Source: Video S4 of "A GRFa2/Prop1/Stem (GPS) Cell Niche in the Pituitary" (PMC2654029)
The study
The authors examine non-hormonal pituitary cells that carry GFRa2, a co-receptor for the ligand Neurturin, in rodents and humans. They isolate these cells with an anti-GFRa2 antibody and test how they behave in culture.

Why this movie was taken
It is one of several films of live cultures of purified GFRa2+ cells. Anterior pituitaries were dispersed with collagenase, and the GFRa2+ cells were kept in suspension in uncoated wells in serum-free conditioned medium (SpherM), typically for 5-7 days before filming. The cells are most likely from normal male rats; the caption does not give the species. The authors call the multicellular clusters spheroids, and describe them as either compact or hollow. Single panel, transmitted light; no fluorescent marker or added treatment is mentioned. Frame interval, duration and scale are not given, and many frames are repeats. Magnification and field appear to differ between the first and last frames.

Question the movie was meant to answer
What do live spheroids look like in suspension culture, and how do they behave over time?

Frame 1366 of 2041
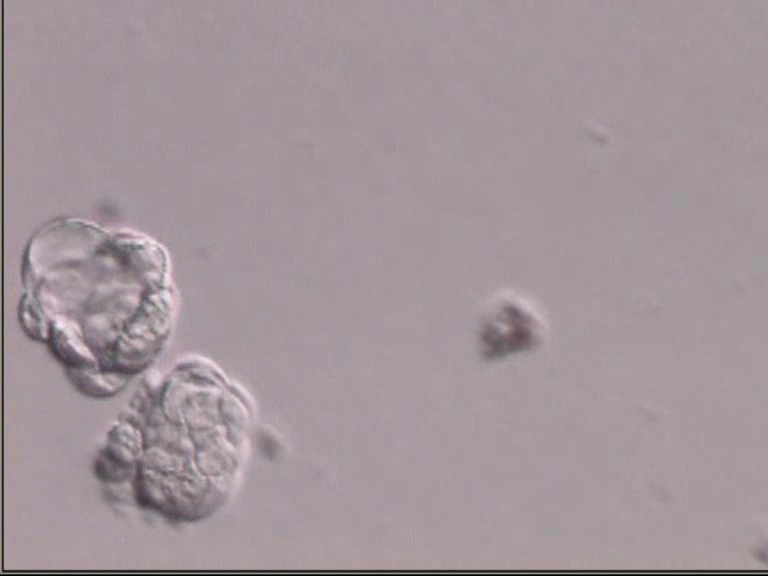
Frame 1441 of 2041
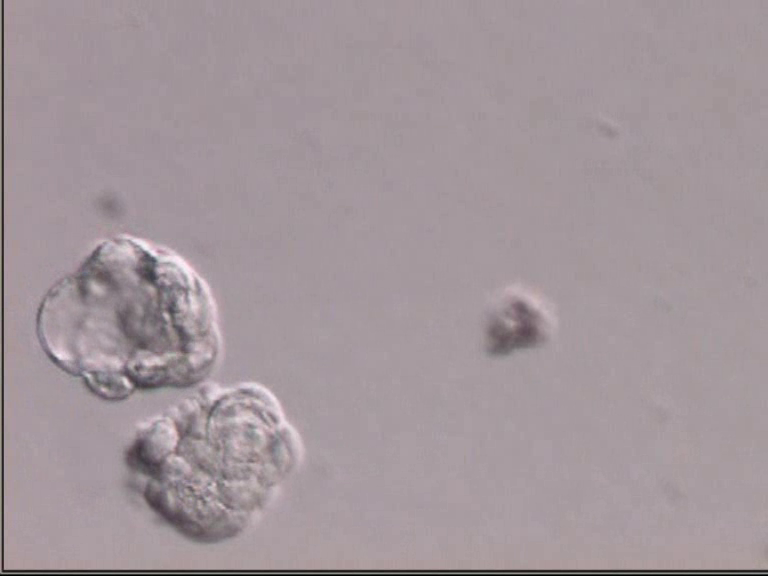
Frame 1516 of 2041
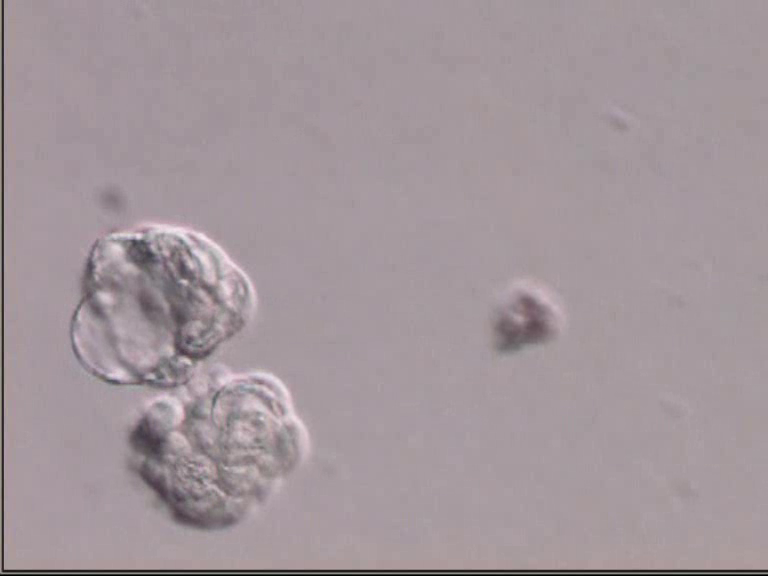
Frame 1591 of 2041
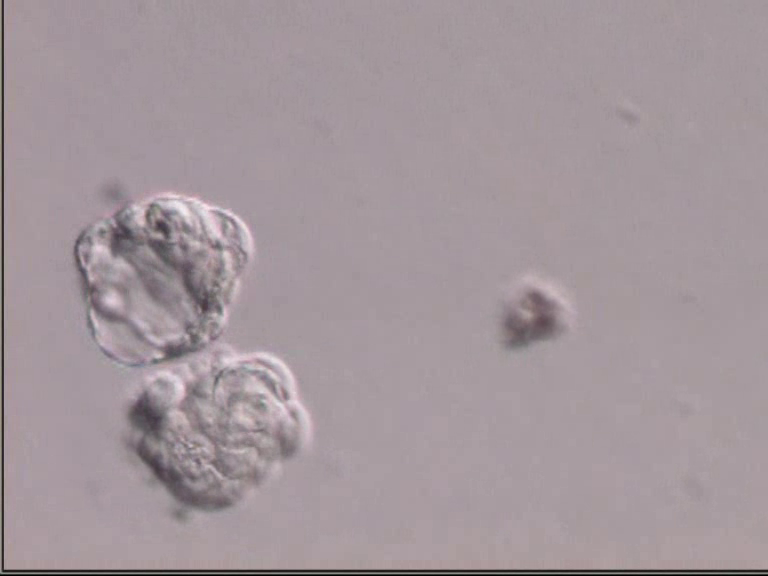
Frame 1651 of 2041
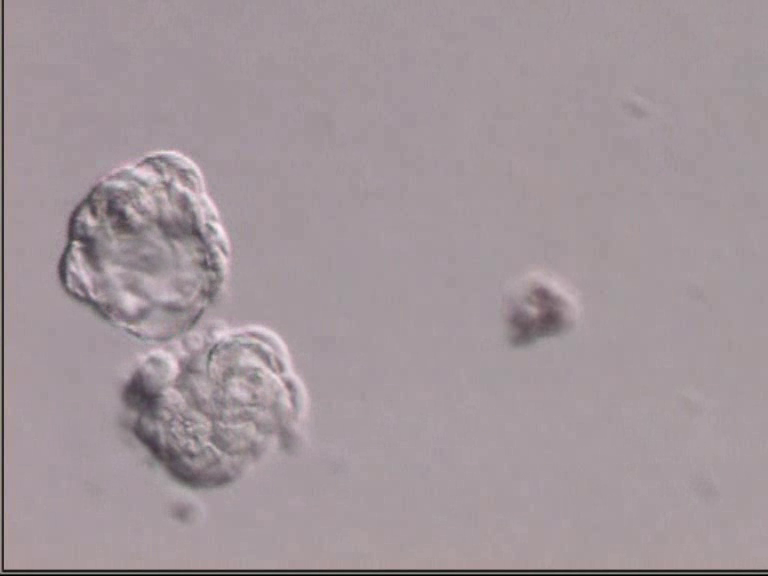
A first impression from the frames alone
The hollow spheroid turns by itself while its compact neighbour hardly turns, so the drive seems local and tied to one spheroid. Seen: after about frame 1225 the dome swings from the contact right round the cyst and keeps going. The compact spheroid, in the same fluid and almost touching, turns little, and briefly the opposite way. Established: at this scale motion stops when forcing stops, so continued turning needs continuing torque. A uniform shear should turn both neighbours in the same sense. Inference: the cyst makes its own torque, most simply with motile cilia facing outward. That would mean an apical surface on the outside, an unusual polarity for a cyst from adult pituitary cells. Cilia are not resolved, and n is two spheroids. The compact one could also be held by friction with the dish.

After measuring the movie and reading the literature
A hollow pituitary cell ball spins itself
In this film of one pair of pituitary cell balls, the two first turn together as one body, then the hollow one keeps turning by itself for about one full turn while its compact neighbour almost stops, so the push seems to come from the hollow one, probably from the beating cilia the authors already describe in these cultures.

No test of mechanism was possible: there is no inhibitor, bead, fixed control or polarity marker in these films, and cilia are not resolved on this cyst. What follows is one pair of spheroids and one release event.

The observation holds. A hollow spheroid of GFRa2+ pituitary cells turns about 418 degrees between frames 1225 and 1765, while its compact neighbour ends 6.5 degrees the other way. The hollow figure is approximate because the cyst also tilts. The brief opposite turn is real: -27 degrees against +100.

The frames before are as telling. For 1225 frames the two turned nearly as one body, 257 and 204 degrees, with the line joining them swinging 236. Then the contact slipped and the hollow one turned alone. So the compact spheroid was not firmly held while it was carried, though it may have caught on the dish later. It also turned about 50 degrees again after frame 1785, which speaks against calling it wholly passive.

Flow or stage motion is unlikely. Background specks show a zoom but no rotation. In S5, probably the same pair, the hollow spheroid tumbles away while the compact one turns 4 degrees and specks stay in place. S4 has jumps near frames 1345 and 1777, so speeds before and after release should not be compared closely.

Being hollow is not the cause. The compact spheroid of S6 turns about 209 degrees by itself, and the compact, ciliated one of S3 does not turn (-0.9 degrees). Counting spheroids I take to be distinct, one of one hollow and one of three compact turn. Drive belongs to individual spheroids, and having cilia does not guarantee turning.

Outward motile cilia remain the likely engine. The paper marks cilia on the outer edge of a spheroid in Figure 4A, labels beating in S3, and states that some spheroids contain cilia and move actively, citing this film. In S7 colonies, about seven fixed spots flicker throughout, as ciliated cells would. This is evidence about the culture, not about this cyst.

Ciliated spheroids that spin and travel are known from airway cells; AggreBots join ciliated to cilia-inactive modules on purpose. What is left as new is a measurement in one pair of joint turning and then slipping free. The finding is real, but its core is already in the source paper.

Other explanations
1. Bulk flow, stage or field rotation, about 4%. For: settled specks do not report flow above the dish floor. Against: specks fixed in S4 and S5 and neighbours differ within the same frames.
2. Compact spheroid has drive too but is held by friction, about 25% as a contributor to its low rotation. For: it turned about +50 deg late in S4 and another compact spheroid, S6, turns by itself. Against: it was carried 204 deg in frames 1-1225, so it was not firmly held then. Not separable from lack of drive; does not remove the hollow one's drive.
3. Compact spheroid drives the hollow one through the contact, about 3%. For: near contact in S4. Against: in S5 the hollow one keeps moving after clear separation, if it is the same pair.
4. Non-ciliary torque such as collective cell crawling, about 12%. For: no cilia resolved; a ciliated S3 spheroid does not turn. Against: uncoated suspension culture, tumbling and travel without attachment, cilia documented in the culture.
5. Zoom, editing or registration artefact, under 1%. Zoom and cuts are real but cannot turn one body and not the other.

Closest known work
Nearest for this tissue: PMC2654029, the source (keyword passages, figures and movies opened): same spheroids, cilia and active movement; turning not measured.
Nearest for the principle: PMC12467051, AggreBots (keyword passages opened): airway spheroids with outward cilia rotate and travel, and cilia-active modules are joined to cilia-inactive ones. Differs: airway cells, engineered, permanent joins.
PMC10811512, Anthrobots (keyword passages opened; abstract): cilia-powered circular and linear movement of spheroids from adult airway cells.
PMC11920404, Rathke's cleft cyst review (keyword passages opened): ciliated epithelium lining pituitary cysts; not movement in culture.
PMC7543094 (keyword passages opened): cilia-like apical structures on GPS cells in tissue.
PMC5912746: keyword search, no match for cilia, motility or rotation. PMC4730319: reviews the source's GFRa2 spheres; no cilia passage returned.
Left as new: only a measurement, in one pair, of joint turning followed by slipping free.

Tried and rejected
1. Hollow form as the cause: rejected. S6, compact, turns +209 deg; S3, compact, -0.9 deg (synthetic +6 deg recovered as +5.78, specks in S6 move only as zoom and pan would give).
2. Flicker map for cilia: finds fixed flickering spots in S7 and an edge band including the labelled margin in S3, but in S4 body motion and compression blocks dominate: uninformative for this cyst, not a negative.
3. Close views of the cyst margin: cilia not resolved.
4. Permanent pinning of the compact spheroid: weakened by its turning in frames 1-1225 and after 1785.
5. S5 net in-plane rotation (235 deg) reverses sign and mixes with tumbling; not used as a turn count.
6. Speed ratio before and after release (0.167 to 1.285 deg/frame): not used as proof of unloading, since the film has cuts and playback rate is unknown.

